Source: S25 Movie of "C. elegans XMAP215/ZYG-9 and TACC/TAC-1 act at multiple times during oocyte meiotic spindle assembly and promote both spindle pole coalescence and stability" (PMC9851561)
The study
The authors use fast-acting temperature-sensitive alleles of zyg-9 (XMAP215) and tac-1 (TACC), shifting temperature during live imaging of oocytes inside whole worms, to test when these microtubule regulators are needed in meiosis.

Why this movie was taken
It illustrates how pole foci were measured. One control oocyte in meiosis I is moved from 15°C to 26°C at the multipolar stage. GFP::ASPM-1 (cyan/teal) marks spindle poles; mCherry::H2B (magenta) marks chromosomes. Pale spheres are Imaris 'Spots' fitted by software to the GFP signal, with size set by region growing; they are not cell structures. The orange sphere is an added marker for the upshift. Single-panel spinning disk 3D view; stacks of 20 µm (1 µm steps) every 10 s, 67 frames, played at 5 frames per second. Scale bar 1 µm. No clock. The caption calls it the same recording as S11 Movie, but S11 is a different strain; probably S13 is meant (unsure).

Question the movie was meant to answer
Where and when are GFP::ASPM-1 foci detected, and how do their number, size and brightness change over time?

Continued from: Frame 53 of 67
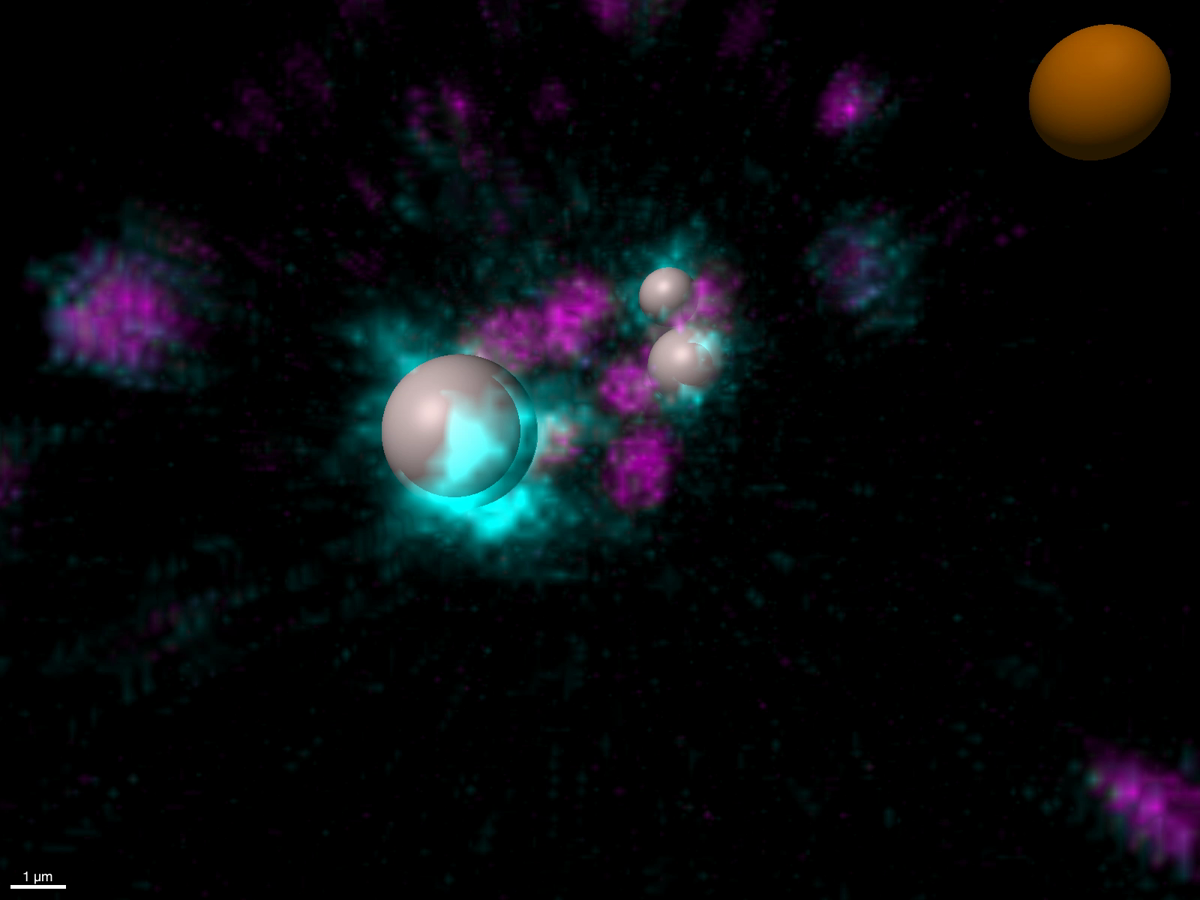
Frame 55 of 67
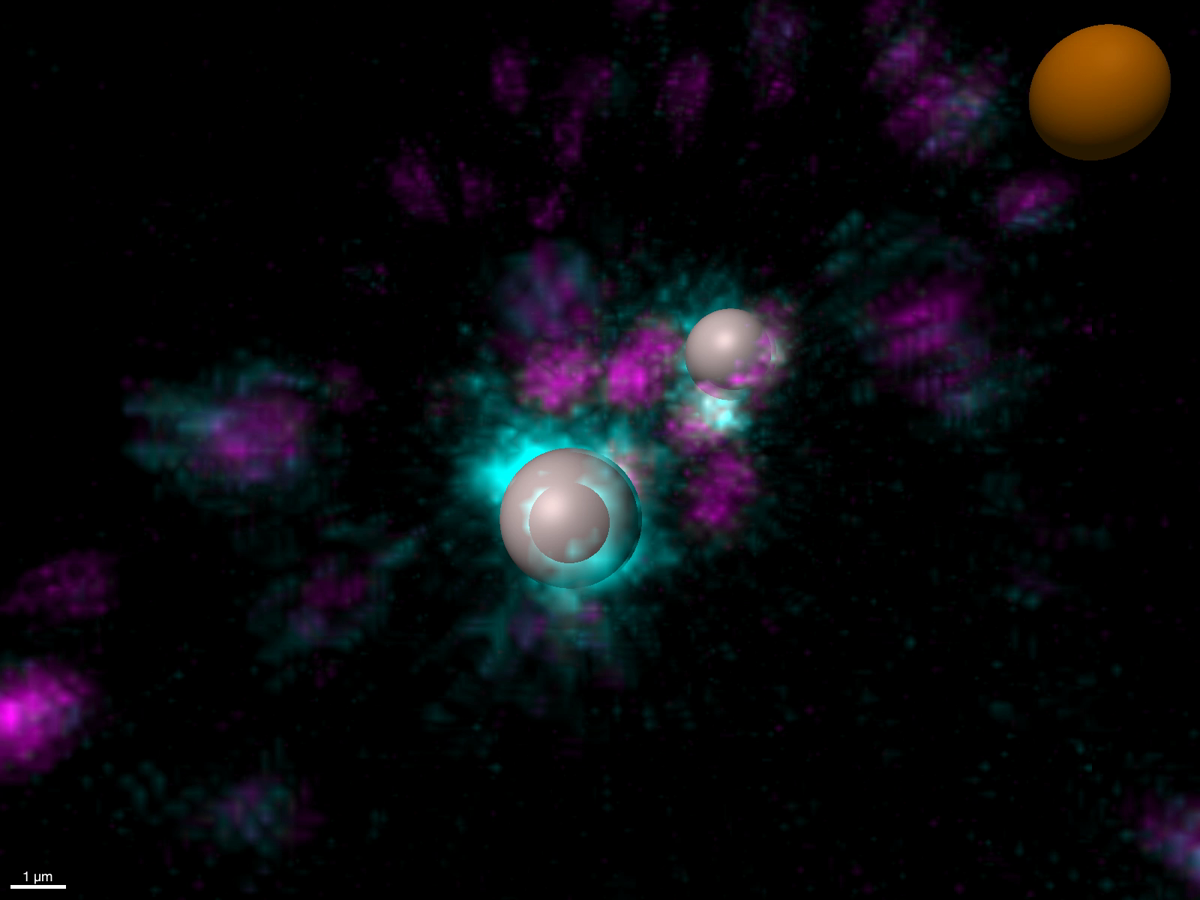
The oocyte's weaker pole returns to a single Spot by about 340 s after the upshift, but its ASPM-1 has probably not merged. Within 10 s one Spot of about 1.4 µm replaces the two, leaving a bright patch uncovered on one side. By the next time point the Spot has grown to about 1.6 µm and covers that side, while a bright patch lies exposed on the other. The fit is probably switching between or spanning the same two clusters of microtubule ends.

The stronger pole stays large, its Spot near 2.6 µm, with one dense ASPM-1 mass beneath it. That mass first extends past the outer edge of the Spot, then past a lateral edge near a bivalent, while its total signal hardly changes. Outside nuclei sweep past, making a turn of the spindle likelier than rapid ASPM-1 redistribution. The rounded outline within this Spot is where an optical slice cuts the fitted sphere, so it does not count as another focus. Separation stays near 4 µm, and the bivalents still form no plate.

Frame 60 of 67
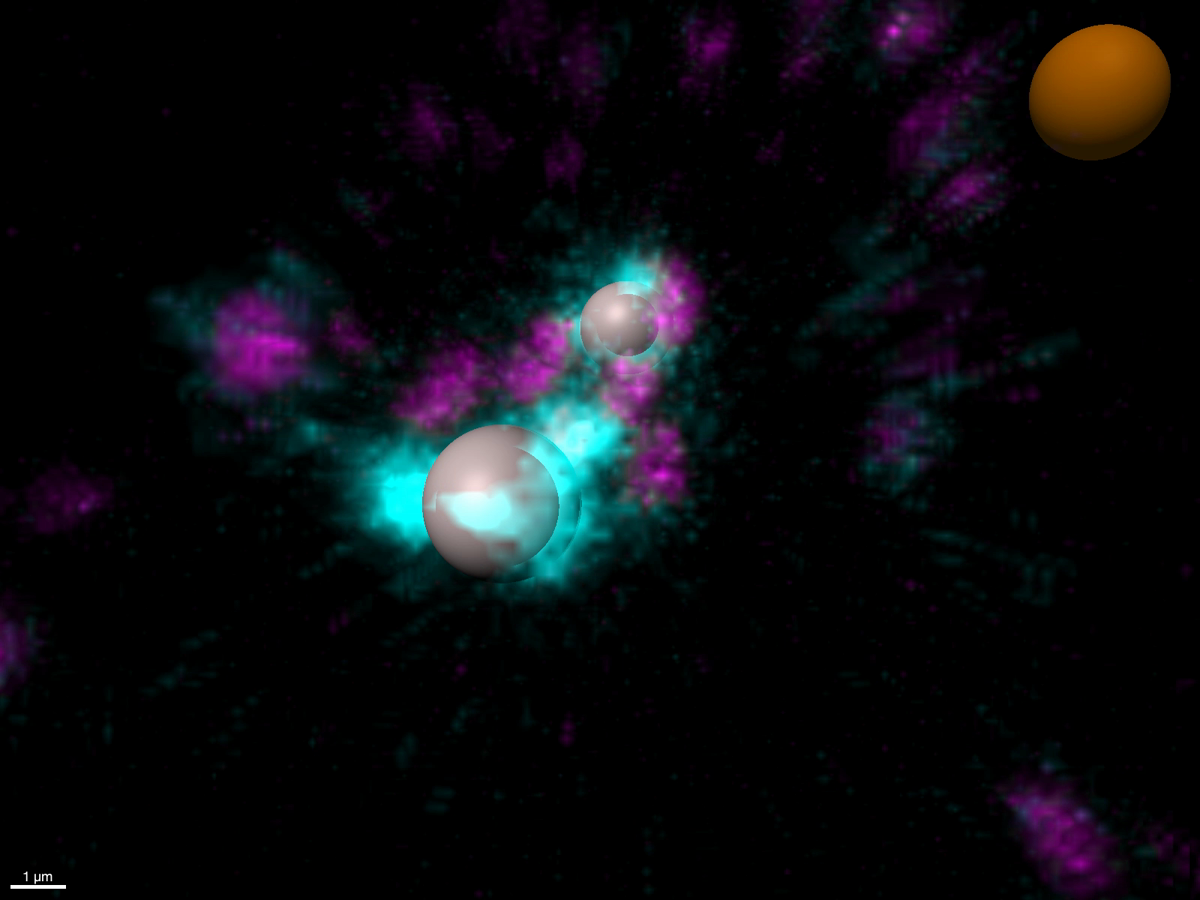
The oocyte merges the two clusters at its weaker pole within 10 s, and one focus then holds to about 390 s after the upshift. Where two ASPM-1 patches lay at about 340 s, a single compact core now sits beneath the Spot, which stays near 1.6 µm, and the pole's signal has risen by about a third while H2B is steady. Inward clustering of microtubule ends, probably with recruitment, fits this better than a change of view, because the single core persists through several turns.

The stronger pole still holds much more ASPM-1 but gains little, about a tenth, although it is bright enough to saturate the display and a larger gain could be masked. It is not one compact focus: by now its ASPM-1 spreads from a lateral lobe to a patch facing the bivalents, beyond a Spot of 2.5 to 2.9 µm.

Projected separation dips near 3 µm, then returns to 4, as tilt would produce. At least five bivalents form an arc between the poles, without a plate or segregation.

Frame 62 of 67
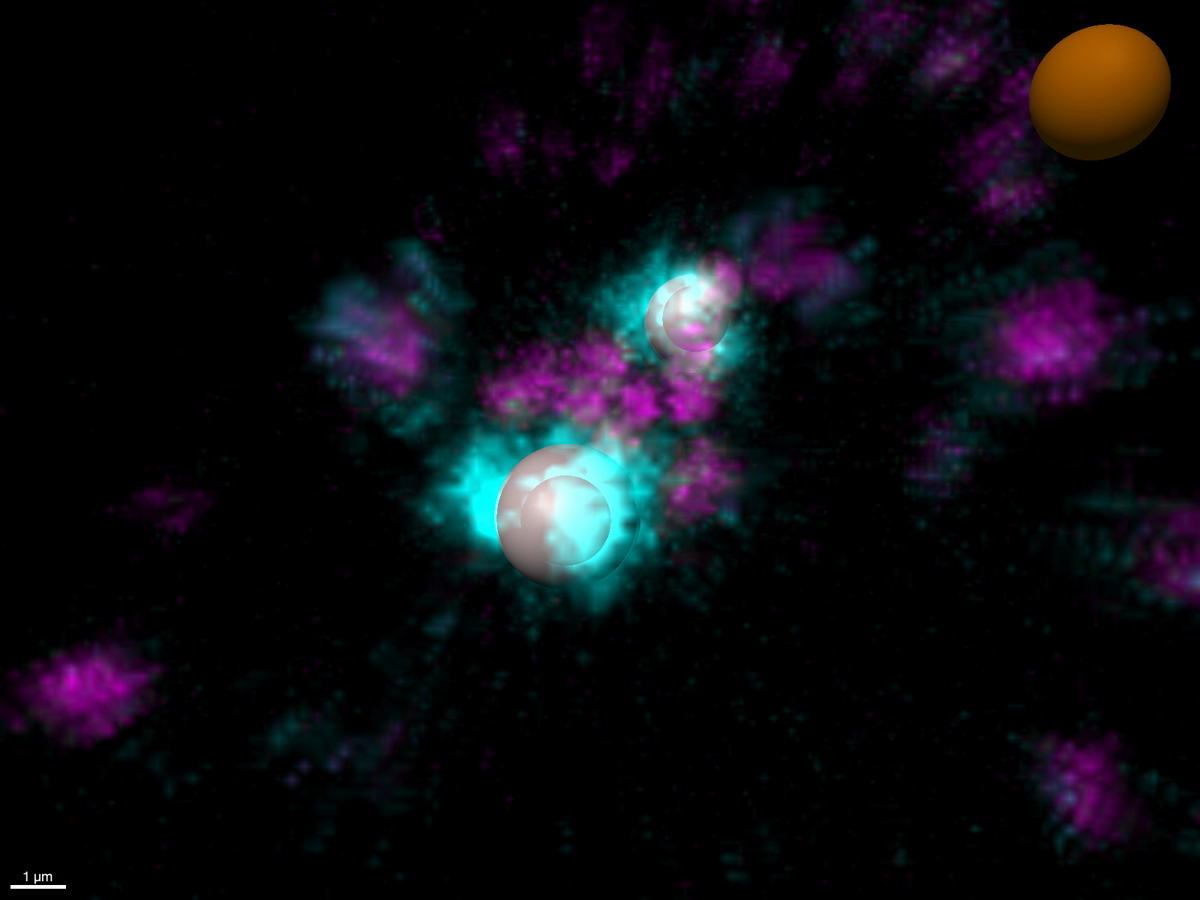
The oocyte keeps its bipolar arrangement to about 410 s after the upshift, and its bivalents now lie closer together between the poles. At the stronger pole, the ASPM-1 patch facing the bivalents is gone within 10 s as signal becomes a compact mass around the Spot. This fits inward gathering of microtubule ends, but 10 s later a lateral lobe stands out again, so the compactness was brief or a matter of viewing angle. The Spot stays near 2.6 µm.

The weaker pole keeps its single focus with nearly constant total ASPM-1, and its Spot stays near 1.6 µm. More signal shows around the Spot as the spindle shifts and turns, so this is probably a changed view rather than recruitment. Projected separation rises from about 4 to nearly 5 µm, then falls to about 4, so tilt is again likely.

Four or so bivalents close into a band roughly across the axis, with others beside the stronger pole and overlapping the weaker one. That may be early congression, but it is not yet a plate.

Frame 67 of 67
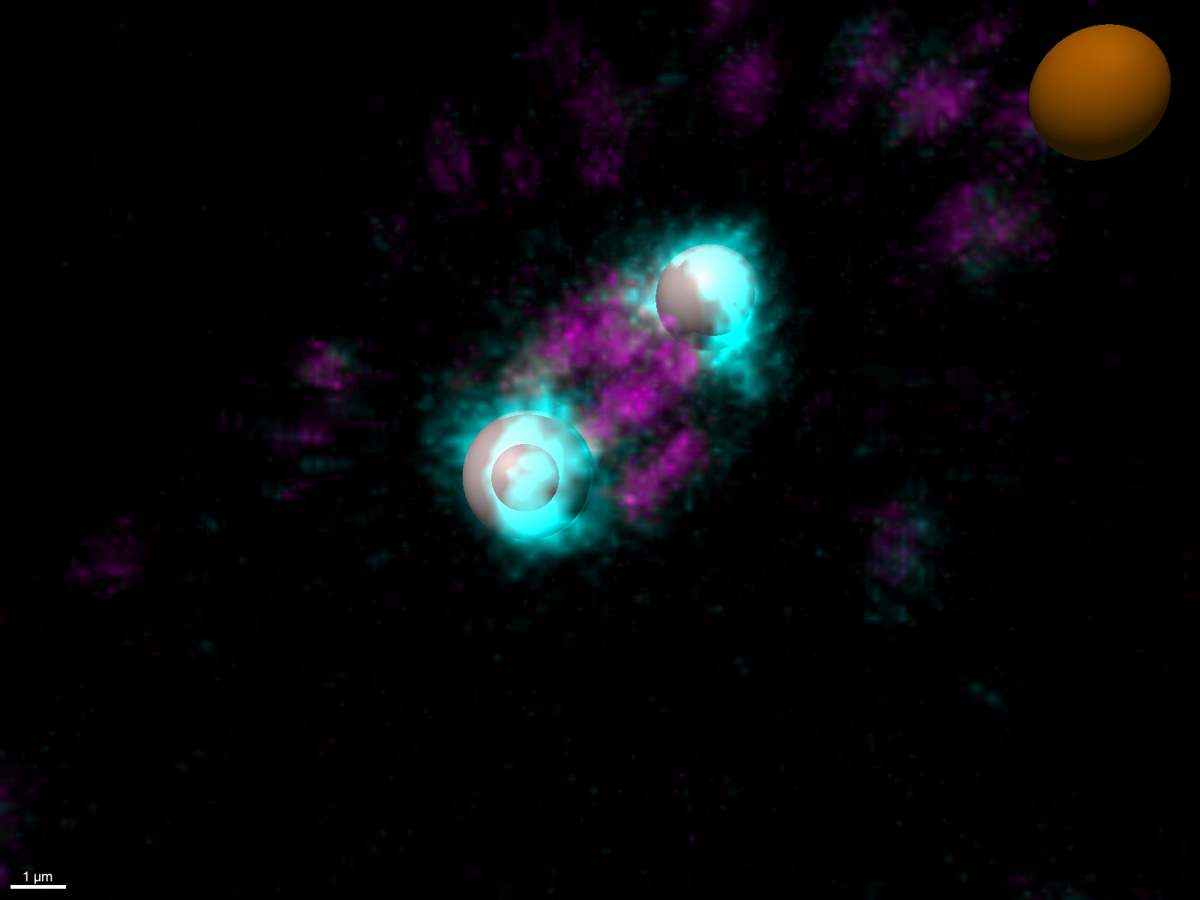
The oocyte ends the movie with a bipolar spindle, about 460 s after the upshift, with its poles more evenly matched than before. At the stronger pole, a broad lateral lobe of ASPM-1 persists for about 30 s, then draws into a compact mass as the Spot narrows from about 2.6 to 2.4 µm. The weaker pole gains roughly 30% more ASPM-1, filling and capping its Spot, which widens from about 1.6 to 1.9 µm. It now holds about four fifths of the stronger pole's signal, up from nearly three fifths at the start of this interval. H2B ends no brighter, so recruitment and continued clustering of microtubule ends are probable, although a late turn may exaggerate the final compactness. Projected separation rises from about 4 to over 5 µm, then falls below 5, which could be tilt or the start of the spindle shortening that precedes anaphase in this organism (PMC8963883).

The bivalents now lie between the poles. The one overlapping the weaker pole joins the main group, and the outlier ends as a body elongated along the axis. This strengthens the case for congression, without a clean plate or anaphase. In this control, up to about ten fluctuating foci gave way to two larger, brighter poles.

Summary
The oocyte builds its acentrosomal spindle by gathering ASPM-1 into foci around the bivalents and reducing these to two poles. From other work, dynein with ASPM-1 and LIN-5 keeps microtubule minus ends focused at these poles (PMC8963883); this movie shows neither motors nor tubulin. At 0 s the bivalents are scattered and no foci exist. By 90 s they have drawn together within a patchy ASPM-1 halo, consistent with nuclear envelope breakdown, and the first Spots have appeared. Foci reach about ten at 160 s, before the upshift marker at about 200 s, and about nine just after it, then consolidate. By about 310 s most ASPM-1 lies at two opposite ends, though extra Spots persist. From about 450 s the oocyte mainly keeps two poles, one long dominant, the other alternating between one cluster and two until it merges at about 550 s. By 660 s both poles are bright and compact, with the bivalents between them but no clear plate or anaphase. The late fall in pole separation may be the start of spindle shortening.

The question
Largely answered. Spots first appear at about 80 s (frame 9), beside the chromosome cluster. They reach eight by frame 13 and ten at frame 17, fall to five at frame 19, return to nine at frame 22, drop to four or five, touch two before rebounding to five at frame 32, and end at two poles (frame 67). The multipolar peak therefore precedes warming. The dominant Spot widens from about 1.7 to 2.6 µm by frame 32 and ends near 2.4; the weaker pole's Spot ends near 1.9. In the same recording without Spots (S13 Movie), the weaker pole holds about half the stronger pole's ASPM-1 at frame 26, a quarter at frames 41–43, a little under half by frame 48 and four fifths at the end; display saturation makes these ratios approximate. Threshold crossings, split fits and movement blur exact counts, and the perspective view makes apparent sizes change with depth. The nested outlines in large Spots are slice-rendering effects, not extra foci.

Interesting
1. The poles mature unequally: one dominates from about 310 s, and the other starts catching up at about 440 s and nearly matches it by 660 s. Chance early clustering or position relative to the cortex could explain this. Fairly sure of the order; measure unsaturated ASPM-1 per pole in 3D across many oocytes, relative to the cortex.

2. The weaker pole alternates between one Spot and two (frames 51–55) over two persistent patches, then holds a single core from frame 56. A pole may be several microtubule-end clusters loosely held together, merging late. Fairly sure of the patches and the merger; image tubulin and ASPM-1 at higher resolution, and acutely deplete dynein.

3. The bivalents stay unaligned for minutes after two poles form, and gather more closely only late, from about 610 s. Congression may depend on pole maturation or lateral microtubule contacts. Tentative, since tilt hides alignment; track bivalents in spindle coordinates, and test whether delaying pole focusing delays congression.

